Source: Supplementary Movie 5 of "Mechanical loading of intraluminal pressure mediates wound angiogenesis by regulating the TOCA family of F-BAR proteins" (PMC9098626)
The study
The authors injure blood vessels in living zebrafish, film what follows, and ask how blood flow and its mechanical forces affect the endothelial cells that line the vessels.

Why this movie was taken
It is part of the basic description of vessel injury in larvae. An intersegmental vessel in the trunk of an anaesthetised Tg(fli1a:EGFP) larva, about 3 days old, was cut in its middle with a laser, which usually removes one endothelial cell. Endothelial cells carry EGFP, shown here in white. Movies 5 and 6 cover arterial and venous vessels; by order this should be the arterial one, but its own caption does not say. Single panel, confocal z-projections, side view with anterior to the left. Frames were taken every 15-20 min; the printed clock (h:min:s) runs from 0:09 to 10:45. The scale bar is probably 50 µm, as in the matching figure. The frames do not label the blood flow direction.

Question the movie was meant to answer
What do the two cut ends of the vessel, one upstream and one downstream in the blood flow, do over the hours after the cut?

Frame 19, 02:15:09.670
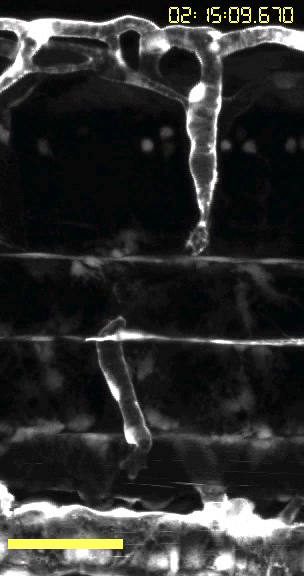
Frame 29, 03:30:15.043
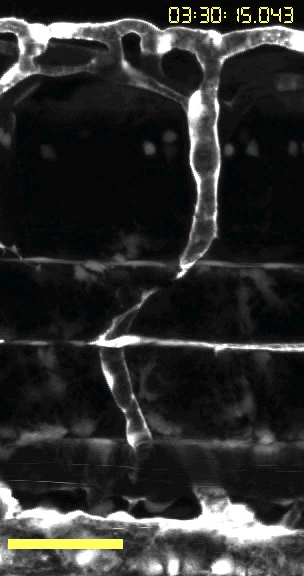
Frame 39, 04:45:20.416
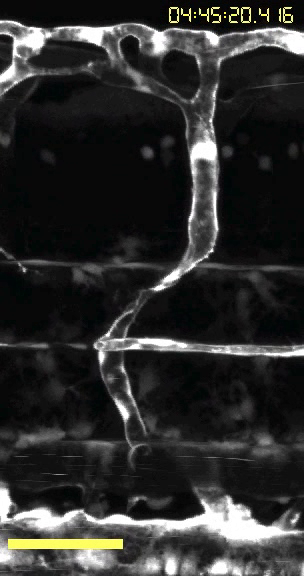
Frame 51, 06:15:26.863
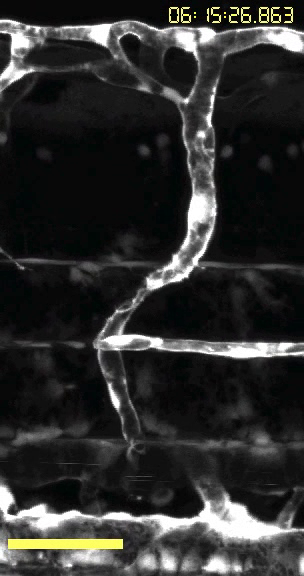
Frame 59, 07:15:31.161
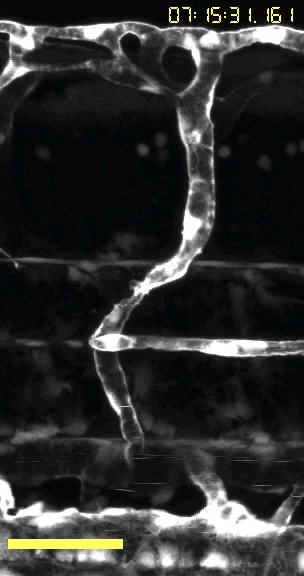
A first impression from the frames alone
The horizontal strand becomes two-walled at about the time blood-cell flashes appear in the ventral stump: possible transient shunt. Seen: the strand is a thin cord with a thicker front until 3:30, shows a dim-centred compartment at the crossing at 3:45, and is thick and two-walled by 4:15. Brief flashes appear between the stump walls over the same interval. Inference: cells entering a blind stump would need oscillation or an outlet, and the strand is the nearest candidate, so the stump might have opened into it or pressurised it. Arrival of cells from the posterior side explains the thickening equally well, and no flashes were identified inside the strand.

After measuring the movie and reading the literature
Midline vessel widens as blood cells return
In one fish larva, a thin vessel cord beside a cut artery widens into a tube just as blood cells start appearing in the artery's cut stump, but nothing in the film shows that the two vessels are joined.

The deciding tests could not be run: there is no z-stack, tracer, lineage marker or uninjured sibling for this larva, and the search for cells inside the strand failed its own positive control. What follows rests on one larva.

An artery in the trunk was cut, and beside its lower, upstream stump lies a bright horizontal strand at the muscle midline. The first reader noticed that the strand becomes a two-walled tube just as blood-cell flashes appear in the stump, and asked whether the stump had opened into it.

The timing is real. Near the crossing the strand is 5-8 px wide until frame 29, 10 px at frame 31 and 15-16 px by frames 37-41, with a dim compartment and then two walls. By eye, dashes or round cells lie in the mid/upper stump at 0 of 15 time points before 3:45 and about 17 of 29 afterwards. That count is unblinded, and detections near the stump base occur earlier.

The link is not supported. At 2 time points, frames 43 and 45, the stump's posterior wall runs unbroken over the strand, as with stacked tubes. That is after onset; at frames 31-41 the wall is not clearly resolved, so a brief opening is not excluded. Beside the crossing the strand later narrows to 8-12 px, which would fit a shunt that closed, but further posterior it stays 12-17 px wide. Flashes continue to the end.

Cells entering the stump do not need an outlet: the source paper shows beads entering closed upstream stumps by chance. Here the stump's tip is already extending by frames 25-29, the cut ends visibly touch around frames 35-37, and the authors mark joining at 5.2 hpi, about 4:45 on this clock. The first flash precedes visible contact by about 30 minutes, which keeps other readings alive.

The strand is most simply a parachordal lymphatic-lineage cord gaining cells and forming its lumen, inferred from position, stage and behaviour. None of three other long injury movies shows such thickening, judged by eye; repair proceeds without it. The pre-injury panel lacks an obvious strand, but came from a different, two-photon microscope.

I found no mention of the strand in the paper; Fig. 3d, e and the image of Supplementary Fig. 1 were not opened. The nearest paper opened, PMC6737902, reports perfused transient shunts between these arteries and lymphatic-forming sprouts in normal development. Only the coincidence in one larva is left as new. A wound-induced shunt remains possible but improbable, about 7-8%.

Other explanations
1) Transient shunt from stump into strand, about 8%. For: simultaneous onset at frame 31 in 1 of 1 larva; later partial narrowing near the crossing; lumenised three-way connections exist in younger embryos (PMC6737902). Against: unbroken wall at 2 later time points, posterior strand stays wide, no identified cell in the strand (test insensitive), cell entry needs no outlet. The onset window itself is not excluded.
2) Pressure or plasma leak from the injury inflates the strand without a shared lumen, about 5%. For: only this larva shows thickening (0 of 3 other long movies). Against: starts about 4 h after the cut and spreads over 3 h.
3) Injury induces growth of the strand (compatible with the best explanation; untested). Fig. 1d pre-injury shows at most a faint line and 0.4 hpi a bright strand. But pre-injury images were two-photon on another microscope and the series was taken on an FV1200, so depth range and display may explain this.
4) Display or saturation artefact, about 3%. Saturation affects width, but separated walls and cell bodies are visible.

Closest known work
PMC6737902 (opened at passages), nearest: at least 77.5% of future arterial intersegmental vessels transiently form a lumenised, perfused shunt with secondary sprouts, which then disconnect and form parachordal lymphangioblasts. Same: vessel pair and idea of a transient shunt. Differs: normal development soon after secondary sprouting (from about 30-32 hpf), uninjured, connection to a venous sprout.
PMC9042226 (opened at passages): lymphatic cells leave the horizontal myoseptum along arterial intersegmental vessels and form trunk lymphatics by 5 dpf. Same: place, stage range, apposition to the artery. Differs: artery not cut; no strand lumen timing in the passages read.
PMC9098626 (source, opened at passages): beads and Qdots in blind stumps.
PMC6397306 (abstract only): parachordal cells spread to form trunk lymphatics between 48 and 168 hpf.
What is left as new: only the coincidence in time in one larva. No paper was found reporting a cut artery opening into a lymphatic strand in zebrafish (open titles and abstracts only).

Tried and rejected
Automatic wall tracing for stump diameter and flashes slipped onto bright cell bodies and background, so no stump-diameter claim is made and flash counts are by eye. A width profile windowed at rows 335-395 missed the strand in early frames because the tissue drifts downward; replaced by a check. The flash search in the strand failed its injection test. One script failed on an import. My first version said the strand stays wide and that both walls speak against a shunt; narrowed here, because it narrows beside the crossing and the unbroken wall is seen only at 2 time points after onset.

